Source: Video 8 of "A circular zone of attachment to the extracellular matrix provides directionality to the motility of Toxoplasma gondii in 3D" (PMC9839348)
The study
The authors embed Toxoplasma gondii tachyzoites, single-celled parasites that glide without cilia or flagella, in a 3D fluorescent fibrin gel. They image the gel and use digital volume correlation (FIDVC) to calculate how it moves between consecutive image volumes (3D traction force mapping).

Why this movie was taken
It is a second example dataset of a wild-type parasite in fibrin. The parasite expresses tdTomato and appears white here on grey; the fibrin (Alexa Fluor 647) is not shown directly but as a grid of arrows (49 x 49 in x-y). Arrow size gives relative displacement magnitude, enlarged for display; arrow colour gives x-y direction, but the colour wheel is not in the frame. Small arrows across the field include background noise. Single panel, 60x widefield. Force-mapping volumes were taken about 1.6 s apart, 60 over 96 s; the file has more frames than that, so the time per movie frame is unsure. No clock or scale bar; the field is probably about 84 µm wide.

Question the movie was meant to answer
Does the matrix around a moving parasite get displaced, and if so when, where and in which direction?

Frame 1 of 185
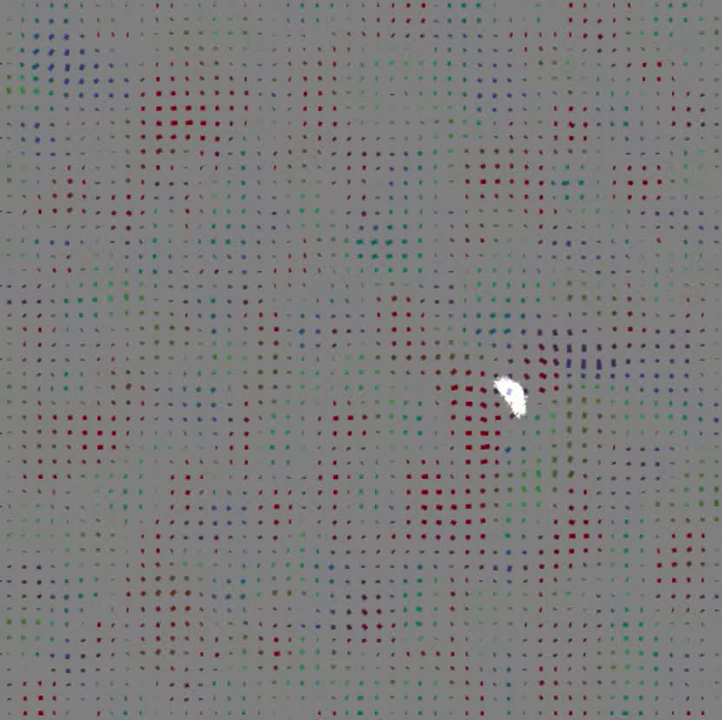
A single Toxoplasma tachyzoite lies embedded in a mesh of fibrin fibres, which it must grip and squeeze through to move. From other work, a tachyzoite glides without visible shape-changing protrusions. Micronemes secrete adhesins such as MIC2 at its apical end, and myosin A, anchored to the inner membrane complex beneath the plasma membrane, drives short actin filaments rearward. Adhesins coupled to that actin should pull the matrix backward and the cell forward, usually along a corkscrew path in 3D. A soft gel should yield under this load, so the displacement map probes where along its body the parasite pulls or pushes on fibrin, and whether it does so steadily or in bursts.

Here the tdTomato-labelled cell is a short, tapered crescent, roughly 5 µm long in this view and possibly foreshortened by tilt. The fibrin beside it shows modest, locally aligned displacements on both flanks, but patches of similar size appear far from any visible parasite, so most of this is hard to separate from background noise. The matrix therefore shows no clear, strong deformation centred on the cell. One frame cannot show whether the parasite is resting or already gliding, nor which end leads.

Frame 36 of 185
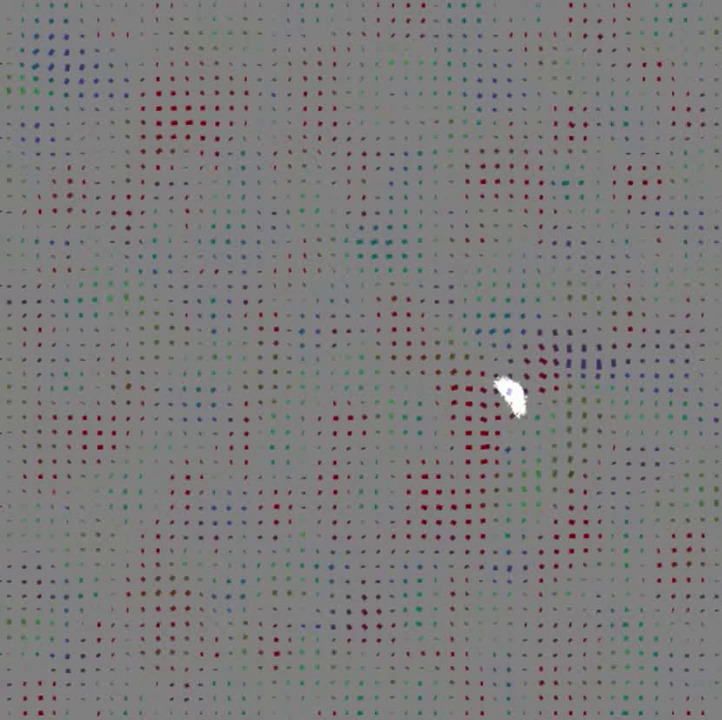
The parasite and the gel tell us nothing new here. The tachyzoite keeps exactly the same outline and position, and the fibrin displacements are unchanged both beside it and far across the gel. That is not good evidence of a resting cell. Displacements are calculated afresh between successive volumes, so the noisy background should reshuffle at each step even if the parasite's motor were idle. A pattern frozen everywhere most likely means the movie is holding on a single time point, with little or no biological time passing.

So it remains open whether myosin A is already pulling on adhesin-bound fibrin. The aligned patches flanking the cell also gain no support from persisting, since the noise far away persists equally. A real traction event should stand out later as displacement that rises above this background, stays centred on the parasite and changes as it moves.

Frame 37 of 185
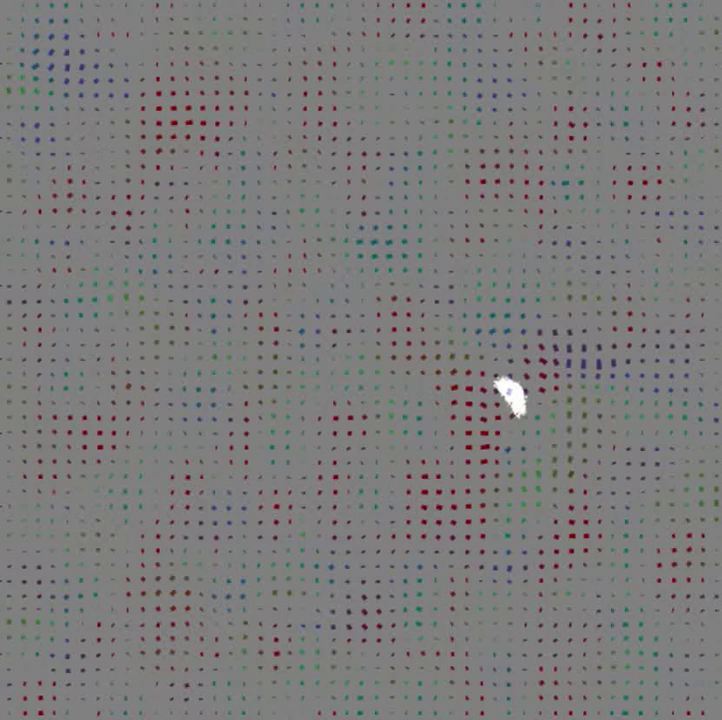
The parasite and the fibrin show no new behaviour: the tachyzoite keeps the same outline and position, and the displacements beside it and far across the gel are the same as before. Because even an idle parasite's surroundings should give a fresh noise pattern with each new pair of volumes, the movie is most likely still holding on the same time point. This interval therefore says nothing about whether the parasite's myosin A motor is engaged, and the unchanged displacements along its flanks should not be read as a sustained pull on the matrix.

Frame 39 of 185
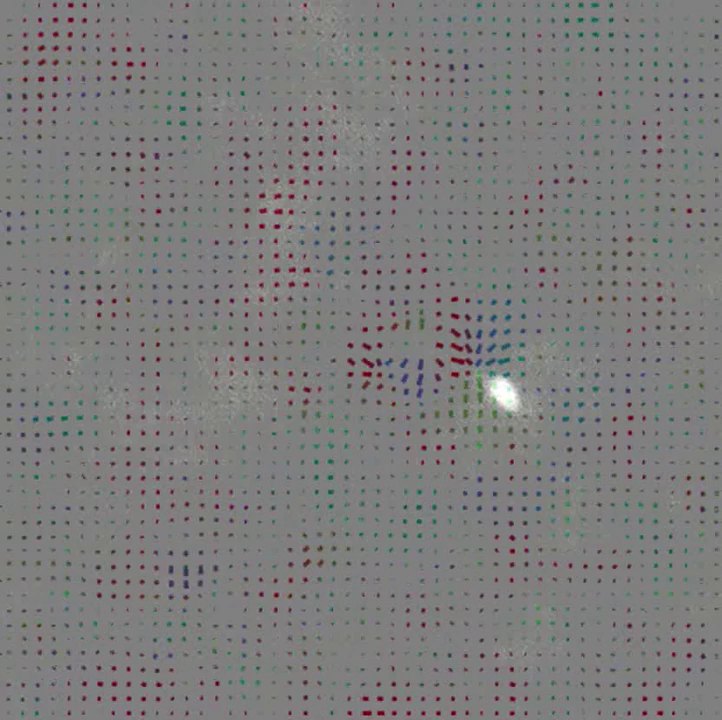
The fibrin around the tachyzoite is now clearly deforming, drawn inward toward a site about 2 µm off one end of the cell. Displacements well above background fan around that site, opposed on opposite sides, while the gel beyond the other end is almost quiet. Each arrow starts at a regular grid point, so its direction can be read without the key, and most near the cell point toward the site. That makes simple pushing aside of the mesh unlikely. My guess is that adhesins grip fibrin there and the myosin A motor loads it.

A second, similarly strong patch lies about two cell lengths beyond that end, with its up-down components reversed, so the mesh there spreads apart. It could be fibrin recoiling after release or the work of an unseen parasite.

The distant noise has also reshuffled, so the hold has ended, supporting the earlier reading. Both ends of the cell have moved the same way, by roughly 0.9 µm and partly toward the site, so it has probably begun to glide. Its rounder, softer outline comes with a changed rendering, so no shape change can be claimed.

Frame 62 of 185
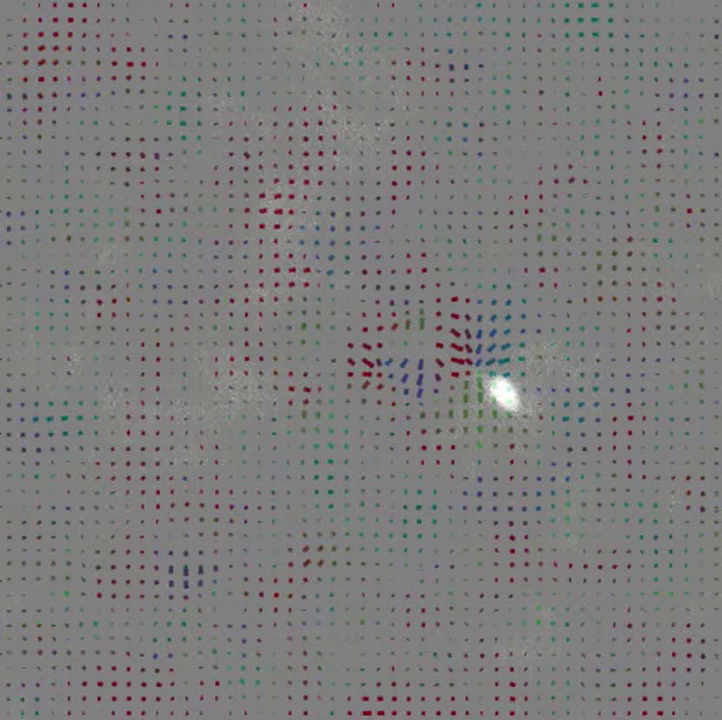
The tachyzoite and the fibrin around it show nothing new. The cell keeps the same outline and place, and the displacements fanning around the point off one end, the reversed patch beyond it and the distant background noise are all unchanged. As in the opening stretch, noise that does not reshuffle means the movie is most likely holding on one time point, so the deformation should be read as a single event, probably a step of a second or two, and not as a prolonged pull.

The map compares consecutive volumes, so it reports fibrin movement, not tension. Fibres held taut by a stalled motor would give almost no displacement, and arrows that truly persisted would mean the mesh was still moving. Whether the parasite goes on drawing fibrin in, releases it so that it recoils, or moves through that point can only be judged at the next step.

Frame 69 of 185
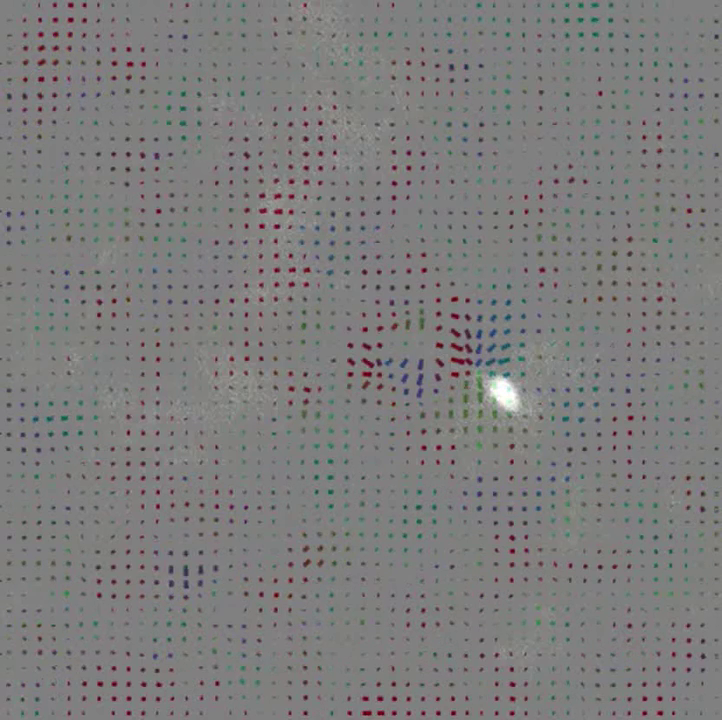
The tachyzoite and the fibrin around it show no new behaviour. The cell keeps its outline and place, and the displacements drawn in toward the point off its one end, the reversed patch beyond it and the distant noise are all the same. The movie is most likely still holding on the same time point, so this interval adds no evidence that the parasite is stalled, nor that it keeps pulling on the gel. The deformation still counts as one brief inward event near one end of the cell, and what grips the fibrin there is not shown.

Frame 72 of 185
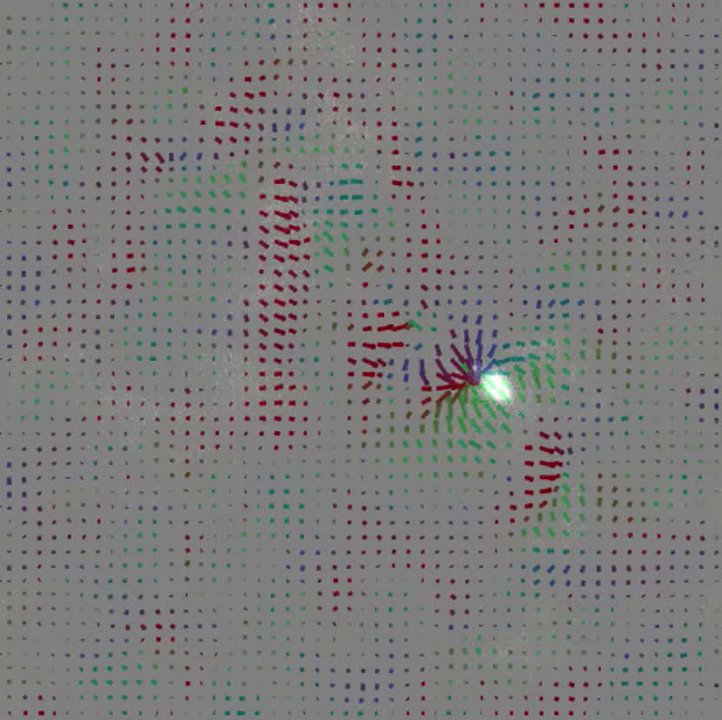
The parasite is drawing the surrounding fibrin strongly in toward the front of its body as it creeps forward. The hold has ended. Displacements beside the cell are longer and now point inward from nearly all sides to a site just off its visible tip, where they overlap. This strengthens the inward pull of the last map, which was weaker and less complete.

The tachyzoite has shifted roughly 1 µm toward that site, identifying it as the likely leading end, while the convergence point stays in the same part of the gel to within the arrow spacing of about 1.7 µm. Adhesins loaded by myosin A probably gather fibres at this grip. Fibrin around the rear flanks moves forward too, which uniform rearward traction along the body would not predict.

A long aligned band several cell lengths ahead moves roughly toward the parasite, so it may be strain carried through the fibres. Fibrin on the band's near side moves the opposite way, however, so another unseen source or background remains possible.

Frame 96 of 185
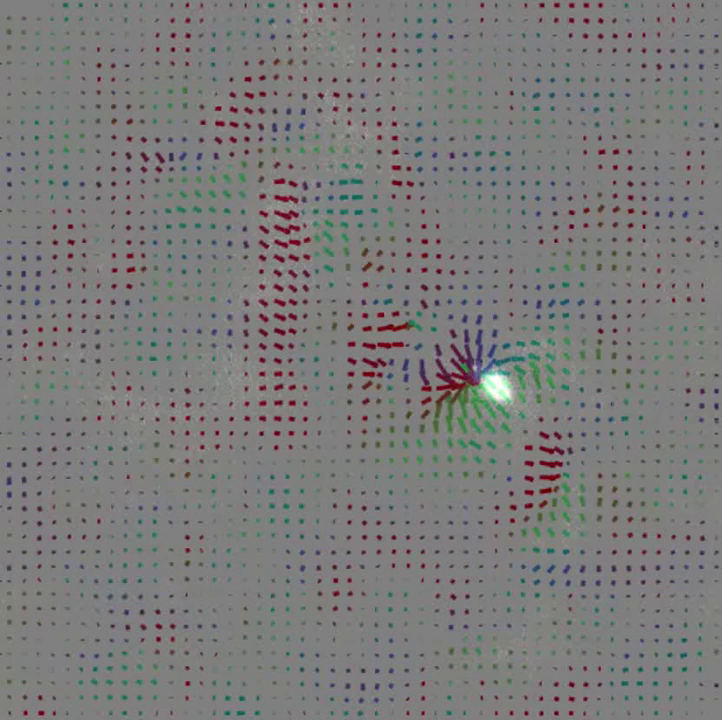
The tachyzoite and the fibrin show no further behaviour: the cell keeps its outline and place, and the displacements converging on its leading tip, the forward-directed fibrin around its rear flanks and the distant noise are all the same. The movie is most likely holding on one time point again, so this is no evidence of a parasite stalled at its grip or of a prolonged pull.

The evidence for an inward pull therefore still rests on two held maps, an earlier weaker one and this stronger one. If they are consecutive volumes, the roughly 1 µm advance between them took about 1.6 s, or 0.7 µm per second. Tachyzoites gliding through 3D Matrigel average about 0.6 µm per second and peak near 2 (PMC3906025), so the parasite seems to keep an ordinary pace while it pulls, although the spacing of the maps is a guess. Whether the body now passes through the gathered site, and whether the fibrin springs back, remains open.

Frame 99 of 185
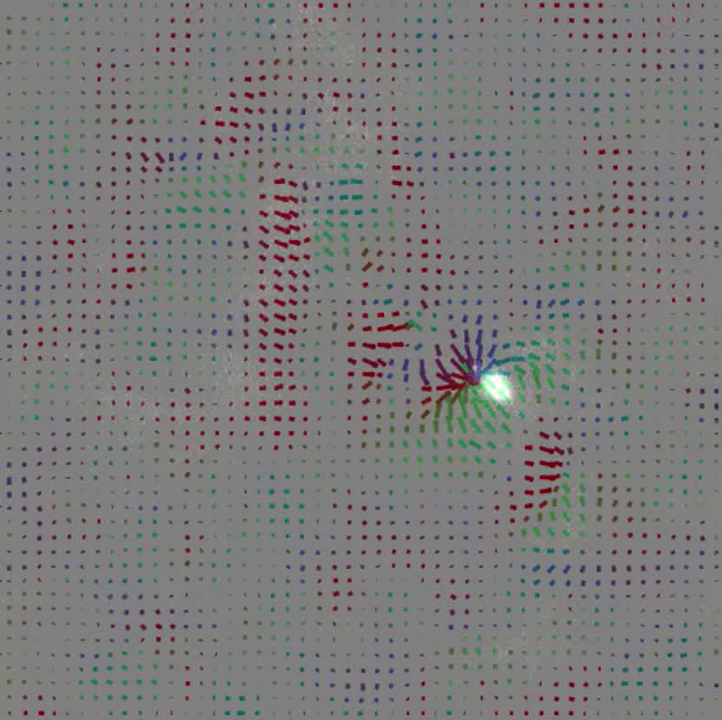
The tachyzoite and the fibrin show no new behaviour. The cell keeps its outline and place, and the convergence on its leading tip and the distant noise are both unchanged, so the movie is most likely still holding on the same time point. Nothing here indicates a stalled parasite or a sustained pull.

The held map does limit what can be said about the gel behind the cell. A compact patch of fibrin displacement lies roughly two cell lengths behind the trailing end, separated from the parasite by nearly quiet gel. Its nearer part moves away from the cell, not inward, and is met by fibrin coming the other way. It could be mesh relaxing where the parasite had been, but no earlier passage through that spot was seen, and the band far ahead of the cell is about as strong. Only the convergence at the tip can be tied to the parasite with any confidence. Whether the cell passes through that site, and whether the fibrin recoils, still awaits the next step.

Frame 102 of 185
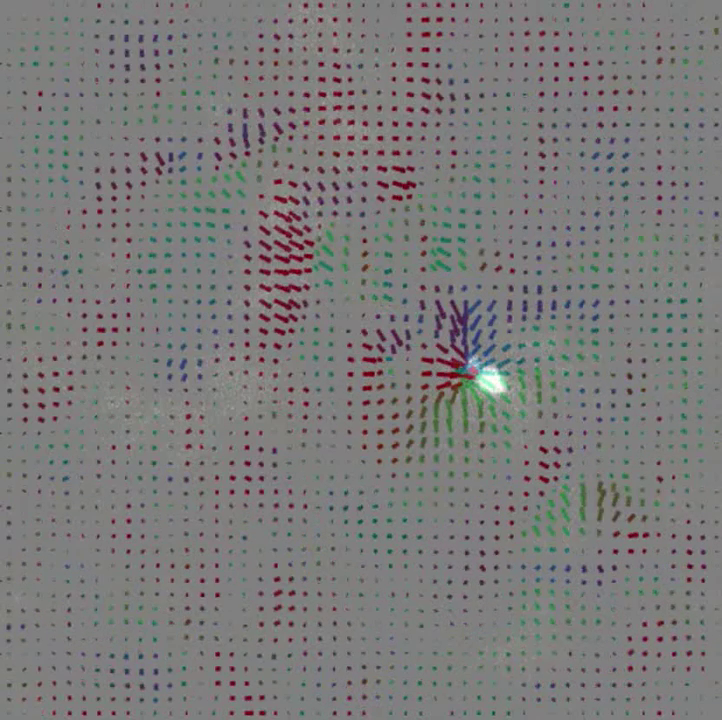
The parasite keeps advancing while drawing fibrin inward, so this looks like sustained loading over successive steps. A fresh map shows the cell about 1 µm further along. Displacements still converge from almost every side, now stronger and longer-reaching on the flank that was weaker, so the pull is more evenly circumferential. The cell moves on but the convergence shows no shift that the arrow spacing can resolve, so one grip fixed in the gel remains the simplest picture.

The bright tdTomato body tapers to this site, with a dimmer, small piece of signal just beyond the bright part. That is probably the front of the cell emerging through a narrow ring where adhesins and myosin A gather fibres, but overlapping arrows obscure it. No outward recoil follows the pull.

Behind the cell, the part of the patch nearest it has weakened while the part farther back has strengthened. The distant band recurs in place and is stronger, making purely random noise less likely there; its source remains unknown.

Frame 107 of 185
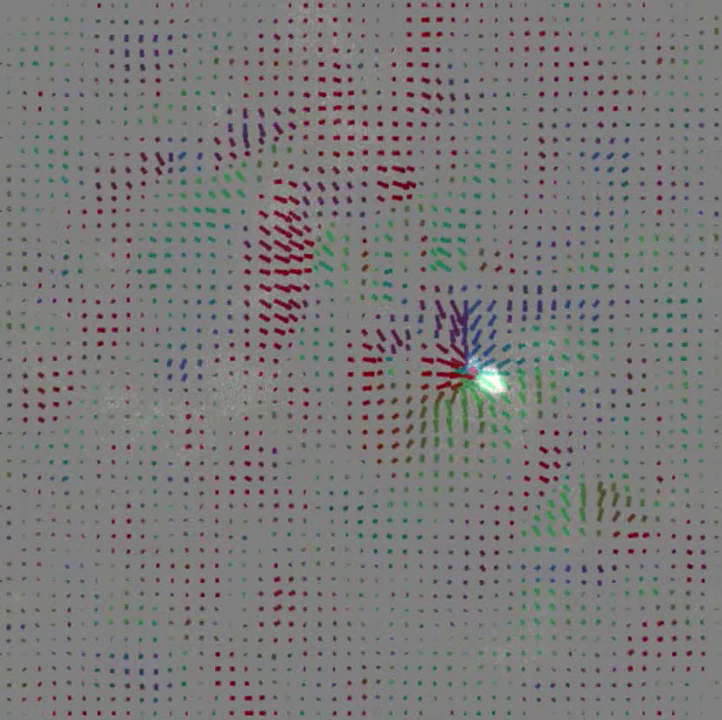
The tachyzoite and the fibrin show no new behaviour. The cell keeps its outline and place, and the displacements converging on its leading tip, the distant band and the weak background are all unchanged, so the movie is most likely holding on the same time point. This adds nothing to the case for sustained pulling, which still rests on three separate maps, and it is not evidence of a parasite stalled at the tip.

The held map does show where the deformation is centred. Fibrin moves inward around one site near the front of the cell, and not around the cell's middle. The mesh just behind the tail is also drawn forward, but this fades within about 3 µm. That would suit myosin A loading adhesins mainly in a zone near the front, probably where the body squeezes through the mesh, more than evenly along its length. Whether the pull stays at this site or slides back along the body as the cell advances should show at the next step.

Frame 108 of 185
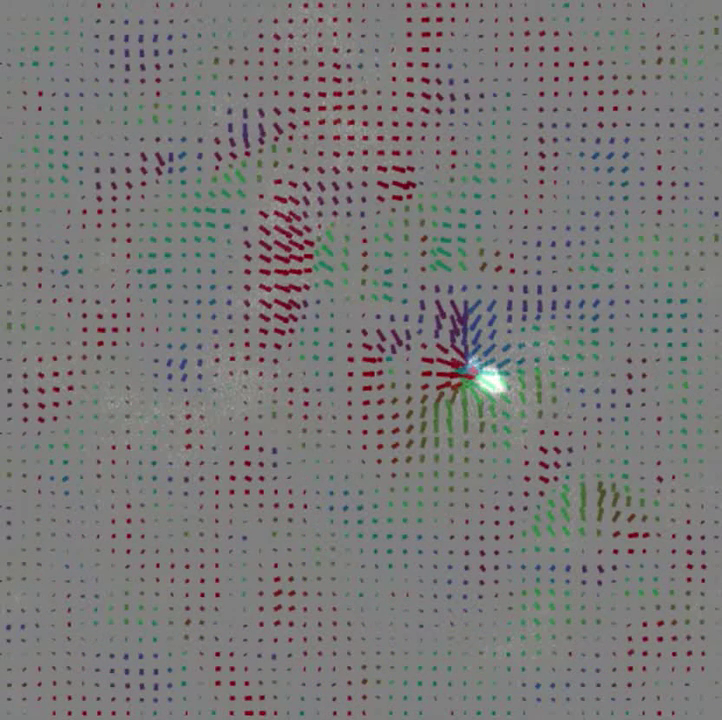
The tachyzoite and the fibrin show no new behaviour. The cell keeps its outline and place, and the convergence on its leading tip and the distant background are unchanged, so the movie is most likely still holding on one time point. Nothing here indicates a stalled parasite or a prolonged pull.

The held map does show how far the parasite's load reaches. On the flank with the longest reach, fibrin displacement fades gradually over roughly 10 µm, about two cell lengths, before it sinks into the background. In other fibrous gels, linked fibres carry strain well beyond the cell pulling on them, so a few adhesin contacts near the tip could probably move this much mesh. The volume correlation also averages over neighbouring regions, which would broaden a tight source, so the real grip may be narrower than the map suggests.

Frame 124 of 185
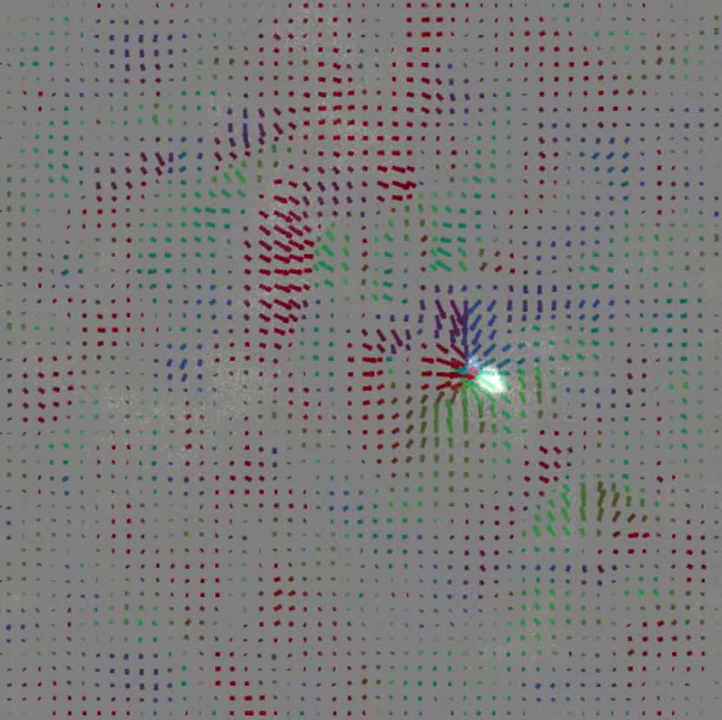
The tachyzoite and the fibrin show no new behaviour. The cell keeps its outline and place, and both the convergence on its leading tip and the distant background stay fixed, so the movie is most likely still holding on one time point. This is not evidence of a stalled parasite or a prolonged pull.

The holds do suggest how much of the parasite's life is on view. Fresh maps have appeared at nearly regular intervals, about every 31 frames since the first hold, so the whole movie probably contains only about six. If these are consecutive volumes, it spans roughly 8 to 10 s, and the inward pull has been followed for only a few seconds. Fibrin drawn in over that time could still be held by adhesins under myosin A load, so the lack of recoil so far does not show that the gel is permanently deformed.

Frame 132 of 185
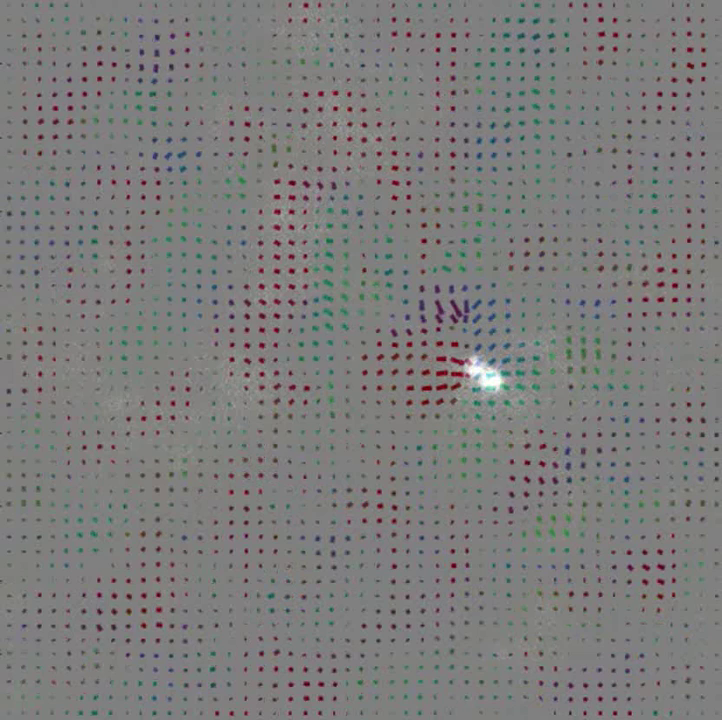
The pull on the fibrin is easing while the parasite lies across the site where it had been drawing the mesh in. In this fresh map, the dim front piece is clearly a bright front lobe, joined by a narrower waist to the rear of the cell. The tip has hardly moved and the rear has advanced only about 0.5 µm, so much of the lobe was probably already there beneath the longer arrows. The waist lies within about 2 µm of the earlier convergence, close to one arrow spacing. This fits my guess of a ring-like constriction, although arrows still cross the waist and 3D tilt could exaggerate it.

Fibrin still converges from ahead, behind and one flank, keeping its earlier directions there but moving less; the other flank has almost lost its inward motion. There is no clear recoil, which should reverse those directions. Weaker displacement means less new movement, so adhesins loaded by myosin A could still hold the gathered fibres taut.

The distant band weakens at the same time, which suits coupling through the mesh but does not prove it.

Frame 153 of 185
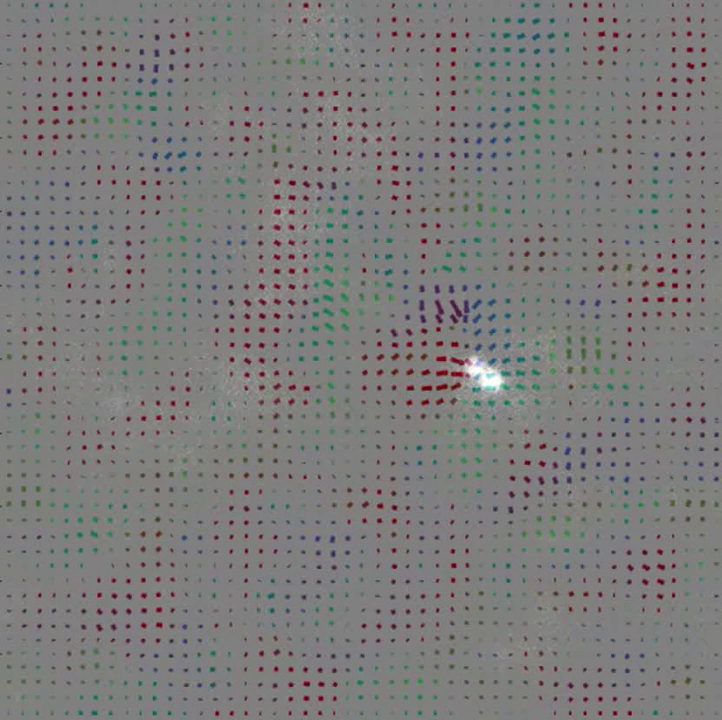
The tachyzoite and the fibrin show no new behaviour. The cell keeps its two-lobed outline and place, and both the displacements around it and the distant background are fixed, so the movie is most likely holding on one time point. The waist is therefore seen at a single moment, and its persistence does not show a parasite stuck in a constriction.

The held map does bear on where the pull acts. Opposing fibrin displacements point inward and meet beside the front lobe, within 1 to 2 µm of the waist and about 2 µm behind the tip. Measured against the gel, this is nearly the place where they met when the strong pull began, although the cell has since moved forward. The gripping zone therefore seems to stay fixed to the matrix while the body passes it, and shows no sign of travelling forward with the tip. A waist that stays put in the gel while the rear lobe shrinks would support a true constriction.

